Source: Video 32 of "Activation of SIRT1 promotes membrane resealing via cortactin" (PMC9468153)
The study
The authors injure the plasma membrane of cultured cells and isolated mouse muscle fibres with a laser, film what follows, and test whether resveratrol, an activator of the deacetylase SIRT1, affects membrane resealing.

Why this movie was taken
It is part of the ex vivo test on single living fibres isolated from the flexor digitorum brevis muscle. By its number in the text, this fibre is from a wild-type mouse fed resveratrol (0.4 g per kg of food) for 5 days, to be compared with fibres from mice on control diet; no label in the frames confirms the treatment. Green is FM 1-43, a membrane-impermeable dye in the medium, used to monitor dye entry into the fibre. Single confocal view, 100x objective. A 405 nm laser hits a 1 µm × 1 µm area repeatedly (15 times, 20 s in total). By the methods, frames are about 5 s apart, with about 20 s before injury and about 4 min after. No clock or scale bar is printed.

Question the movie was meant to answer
After laser injury, does FM 1-43 signal in the fibre change, where, how far and for how long?

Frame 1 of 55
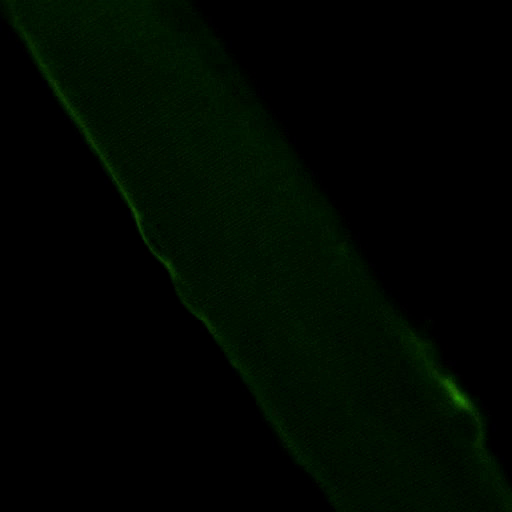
The fibre is a single multinucleated muscle cell packed with myofibrils and enclosed by its sarcolemma, which dips inward as T-tubules. An intact sarcolemma holds back the millimolar calcium outside. In other work on muscle, a tear lets calcium in, and this recruits dysferlin, annexins, MG53 and vesicles or neighbouring membrane to close the hole, usually within tens of seconds to a few minutes. FM 1-43 is dim in water and fluoresces once it inserts into lipid. It cannot cross an intact bilayer, so a breach should let it reach internal membranes such as the sarcoplasmic reticulum and mitochondria. The spread and eventual plateau of that signal will be an indirect measure of resealing, here probably after resveratrol feeding.

At this point, before the laser by the stated timing, the fibre appears intact. FM 1-43 marks a thin line along one sarcolemma, while the interior is uniformly dim with no focus of entry. Faint cross-striations suggest ordered sarcomeres, perhaps with dye in T-tubules open to the medium. The wavy stretch of surface is continuous. The brighter patch on the opposite edge, beside a small bulge, predates injury; it could be folded membrane, an attached cell or a nerve-terminal remnant, and should not be counted as wound-induced entry.

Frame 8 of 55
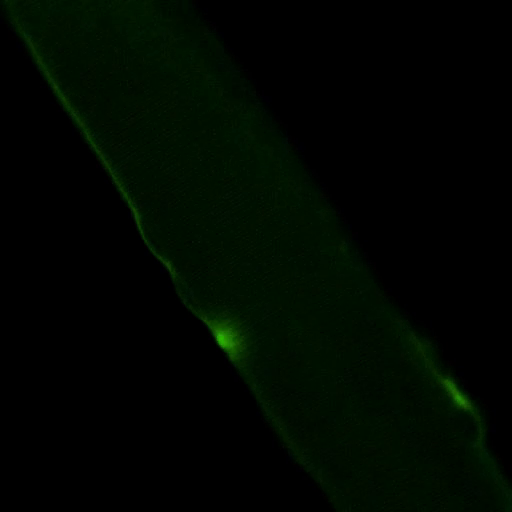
The sarcolemma has been breached, and FM 1-43 is now entering the fibre through one local wound. The membrane stays quiet through frame 5. In frame 6 a small spot appears on the previously continuous edge, just beyond its wavy stretch, and by frame 8 it has grown into a fan reaching inward. The dye is brightest at the edge and fades with depth, as expected if it diffuses from a point source while being captured by the first internal membranes it meets, probably sarcoplasmic reticulum, T-tubules and mitochondria. Laser-induced autofluorescence could add to the first spot but would not easily explain the spreading halo.

Entry is still growing, so the fibre shows no sign yet of having sealed; whether the laser pulses have ended is uncertain. Calcium presumably enters by the same hole, starting repair, though neither is labelled. The fibre keeps its outline without visible contraction, so any calcium rise has probably stayed local. The opposite bright patch is essentially unchanged, confirming it is unrelated to the wound.

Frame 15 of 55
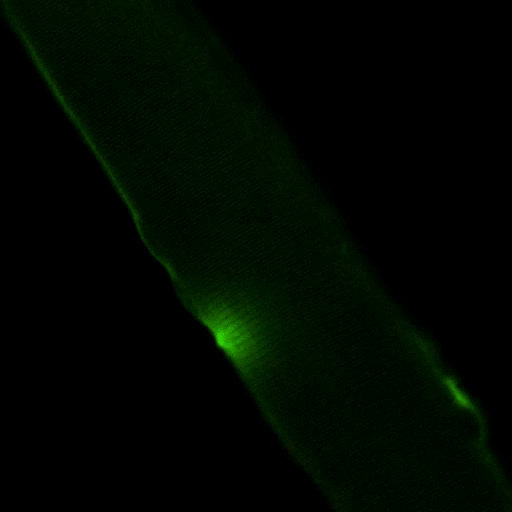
FM 1-43 keeps entering through the same wound and is spreading through the fibre's internal membranes, so resealing is not yet evident. The stained zone roughly doubles in depth to about a third of the fibre's width, and it also widens along the sarcolemma, about equally on both sides. By the stated timing the laser pulses should have ended by now, so continued growth is not simply ongoing injury. The brightest staining stays at the wound and is still strengthening, which suggests a supply that is still open, although inward redistribution of dye already inside could contribute.

The stain now resolves into parallel bands across the fibre. They repeat at twice the spacing of the faint striations seen before injury. Mammalian fibres carry two rows of T-tubules per sarcomere, so the fine striations could be T-tubules already open to the medium and these bands one per sarcomere. That would place much of the new dye in sarcoplasmic reticulum or mitochondria, a guess that spacing alone cannot settle. The order of the bands argues against autofluorescence as their main source. They stay ordered and the outline holds, so the injured sarcomeres have not visibly hypercontracted. The front advances slightly more slowly in the last frames; dilution and binding with distance could explain that without wound closure.

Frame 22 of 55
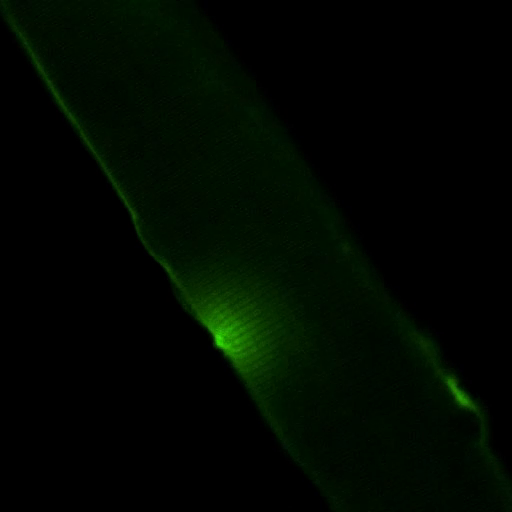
FM 1-43 is still entering and moving deeper through the fibre's internal membranes, with little sign that the wound has closed. Over about 35 s the stain's faint front advances from about a third to nearly half of the fibre's width and spreads along the fibre. The dye gained around the wound is only about 10% less than in the previous interval. The focus at the sarcolemma keeps its brightness while the halo fills, so the source is being replenished, as an open hole would do; redistribution from above or below this plane could add to it. Resealing is therefore not shown.

The cross-bands become clearer and longer, consistent with dye partitioning into sarcomere-aligned membranes. They remain nearly parallel close to the wound with unchanged spacing, so the contractile lattice has survived there. A slight bump starts to form at the wound; it could be membrane gathered for repair or damaged membrane holding dye, which FM 1-43 cannot distinguish.

The two sides of the fibre have also moved apart, by some 2-3% of its width since injury. Water entering with ions through the wound could swell the fibre, but a small change of focal level would also show a wider section.

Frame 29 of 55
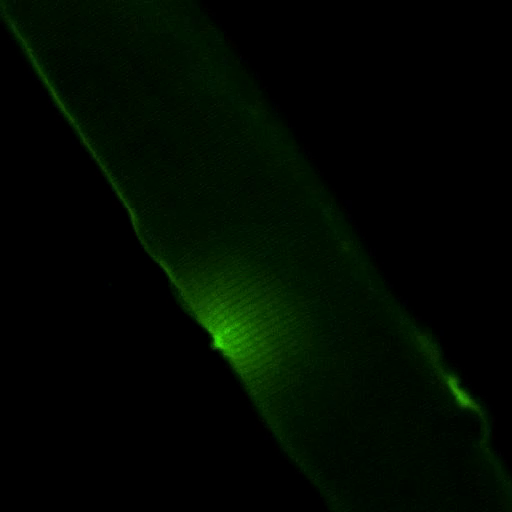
FM 1-43 is still entering the fibre's internal membranes nearly two minutes after first entry, at about four fifths of its early rate. Over about 35 s the faint front creeps to about half the fibre's width and farther along the fibre, while the sarcomere-aligned bands behind it brighten and lengthen. The focus at the sarcolemma stays compact and at least as bright as before. A source that does not fade while so broad a zone gains dye fits continuing entry through the wound better than redistribution alone. The slowing fits a narrowing hole, but also a falling gradient as the nearby membranes fill. The fibre has therefore not clearly sealed.

The sarcolemma at the wound now carries a distinct outward nub, a little less than one band spacing tall and holding dye. It may be membrane accumulating as a repair patch, or a small bleb of damaged membrane. In cultured C2C12 cells, laser-injured membrane bulges outward where vesicles fuse at the wound, and becomes concave when SIRT1 is inhibited [PMC6594621]. The resemblance is suggestive only.

The bands keep their spacing while the fibre has become about 3% wider than before injury. The widening is therefore not visible shortening of the sarcomeres; slight swelling or a shift of focal level could produce it.

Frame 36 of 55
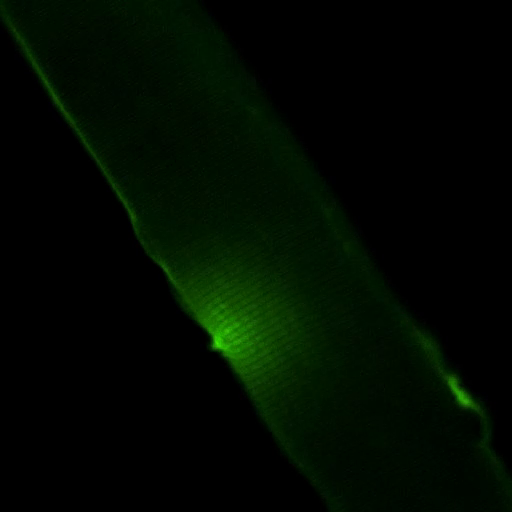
FM 1-43 continues to load the fibre's internal membranes about two and a half minutes after first entry, at about two thirds of the early rate. Bands farther inward and along the fibre brighten gradually, without a new burst. The focus at the sarcolemma holds steady, so the gain farther away is not being paid for by a visible loss at the wound. This favours a reduced but continuing supply. Redistribution of dye from membrane above or below the plane could also feed the bands, so partial closure is likely but neither a leak nor a seal is proved.

The outward nub grows slightly, to nearly one band spacing. Its slow growth argues against a rapidly expanding bleb; whether it is a repair cap is unknown. The sarcomere-aligned bands stay regular up to the injury, so the fibre is tolerating the wound without visible hypercontraction.

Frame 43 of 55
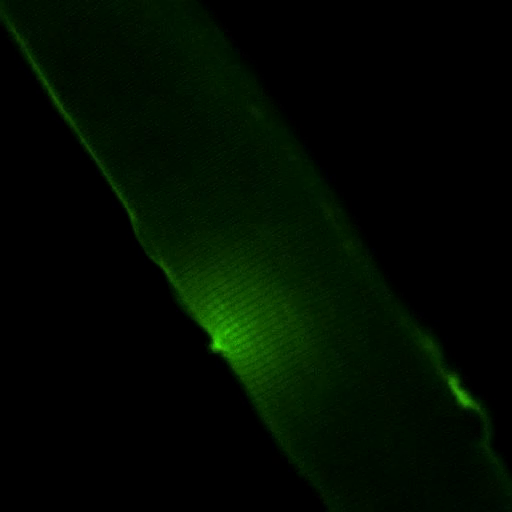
The fibre is still taking up FM 1-43 about three minutes after first entry, but only about half as fast as at the start. Over this interval the dye gathered around the wound rises by roughly another seventh, creeping deeper and farther along the sarcomere-aligned membranes, while the focus at the wound holds nearly constant. The slow-down fits a narrowed wound. It also fits filling of the nearest membranes, which weakens the inward gradient, and slow movement of reversibly bound dye would look much the same. This is not yet a plateau.

The sarcolemma away from the wound brightens slightly, so dye is still available outside and bleaching is not limiting the signal. The interior far along the fibre stays dim beside the wound zone, so entry remains dominated by the wound, although it too is rising faintly. That could be slow uptake through the rest of the surface, the farthest edge of the spreading dye, or a small change of focus.

The nub changes little and the bands stay regular up to it, with no sign of delayed hypercontraction or of the wound reopening.

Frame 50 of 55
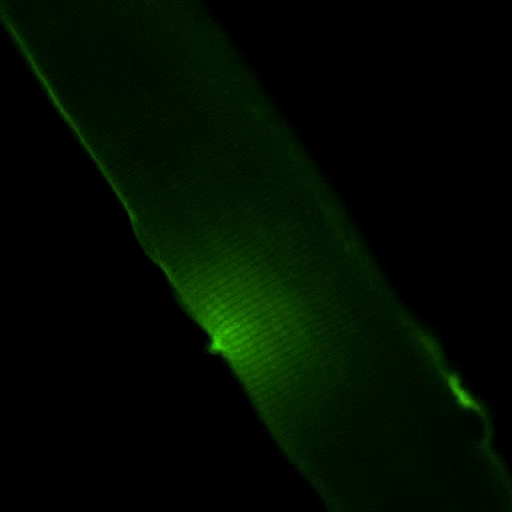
The fibre's internal membranes are still steadily gaining FM 1-43 more than three and a half minutes after first entry, at nearly the same slow rate as in the previous interval. Dye around the wound rises by about a tenth. Sarcomere-aligned bands on both sides brighten and extend deeper and farther along the fibre, with no sudden step, while the focus at the sarcolemma changes little.

If the wound were sealed and dye only redistributing, gains farther out should be paid for by loss near the source. No clear loss is visible here, which tilts the balance toward a residual leak. It does not settle the matter, because dye could also arrive from above or below this single optical plane, and a slight focus shift could sharpen the bands.

The nub projects a little farther, to somewhat more than one band spacing, and the bands stay parallel beside it. Membrane is therefore probably still being added or pushed out at the wound, and the fibre still tolerates the injury without visible hypercontraction or renewed rupture.

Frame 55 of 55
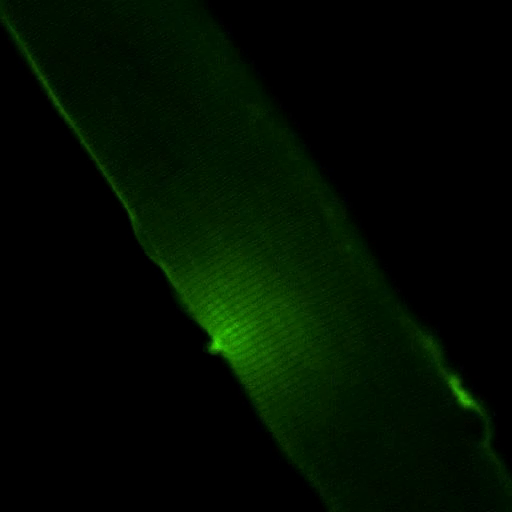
The fibre ends the recording still gaining FM 1-43, about four minutes after first entry. In the last 25 s the dye around the wound rises by another 7% or so, at almost the same rate as in the interval before, while the focus at the wound holds its brightness. The fibre has therefore reached no plateau, and the suggestion of a residual leak stands; slow arrival of dye from outside the plane remains the alternative.

Across the movie, dye entered through one wound and then kept filling the sarcomere-aligned membranes at a rate that fell to a little under half. Clear staining now reaches past the middle of the fibre and faint staining about three quarters of the way across, always brightest at the injury. The falling rate fits a wound that narrowed, or nearby membranes approaching saturation, and the dye cannot date resealing.

The nub is now about one and a quarter band spacings tall and the bands beside it remain regular, so the fibre shows no visible hypercontraction by the end. It is also about 5% wider than before injury with unchanged band spacing, which suggests slight swelling unless the focal level has drifted. Whether resveratrol helped can only be judged against control-diet fibres.

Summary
A muscle fibre's sarcolemma holds back calcium and FM 1-43. In other work, calcium entering through a tear recruits dysferlin, annexins, MG53 and membrane to close it; none is labelled here. FM 1-43 reports a breach by brightening in the internal membranes it reaches.

The fibre excluded dye until about 25 s into the movie (frame 6), when a spot appeared on the sarcolemma. By frame 15 (about 70 s) dye had reached about a third of the fibre's width, brightest at the wound, and by frame 22 (about 105 s) nearly half. Dye around the wound kept increasing to the last frame, but its rate fell gradually to a little under half of the early value. The stained bands repeat at twice the spacing of faint striations seen before injury; they are probably one per sarcomere and perhaps mainly sarcoplasmic reticulum and mitochondria.

The wound focus never faded while the zone around it filled. Continuing entry through a narrowed wound explains this most simply, but redistribution from outside the plane is possible. The bands kept their order and spacing, a nub grew at the wound, and the fibre widened by about 5%.

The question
Yes, FM 1-43 signal rises after injury. It enters at one sarcolemmal wound (frames 6-8), reaches about a third of the fibre's width by frame 15 and nearly half by frame 22. By the end, clear staining passes the middle, faint staining reaches about three quarters of the way across, and dye has spread along the fibre on both sides. The distant interior stays comparatively dim.

For how long? It rises throughout the four minutes filmed, with no plateau: it still gained about 7% in the last 25 s. The stain never clears. Resealing cannot be dated, because a leak, slow redistribution and filling of nearby membranes overlap. In the companion fibre of Video 31, by its number probably the control-diet one, dye near the wound rose about 1.7 times as fast between frames 8 and 15, but at a similar rate at the end. That is the direction expected if resveratrol limits entry, but two unlabelled fibres with possibly different wounds and display settings cannot show it.

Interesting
1. The wounded sarcolemma forms an outward nub, absent at frame 1, starting around frame 22 and growing to about one and a quarter band spacings by frame 55. It could be a repair cap, shed membrane or a damage bleb. In C2C12 cells the injured membrane bulges outward normally and turns concave when SIRT1 is inhibited [PMC6594621]; annexin A6 caps in muscle fibres also give off blebs [PMC9431694]. I am confident that it forms, not what it is. Imaging tagged annexin A6 or dysferlin, with electron microscopy afterwards, would test this.

2. Bands stay nearly parallel right up to the wound, with spacing within a few per cent of that elsewhere. In Video 31 they converge strongly on the wound, as local contraction would produce. Less calcium may have entered here, or the wound may simply have been smaller. I am fairly sure of the difference, unsure of the cause. A calcium indicator, with and without a myosin inhibitor, would separate these.

3. The fibre's two sides move apart after injury, by about 5% of its width, while band spacing stays constant. Osmotic swelling through the wound would do this, but so would focal drift, since the sarcolemma also brightens. My confidence in swelling is low. Z-stacks through wounded and unwounded fibres would test it.

4. Late staining extends somewhat farther toward the wavy stretch of sarcolemma than away from it, although the early spread was symmetrical. Internal membranes may connect unevenly, or the fibre may tilt through the focal plane. My confidence is low. Z-stacks, or bleaching a stained patch and measuring its recovery, would test it.

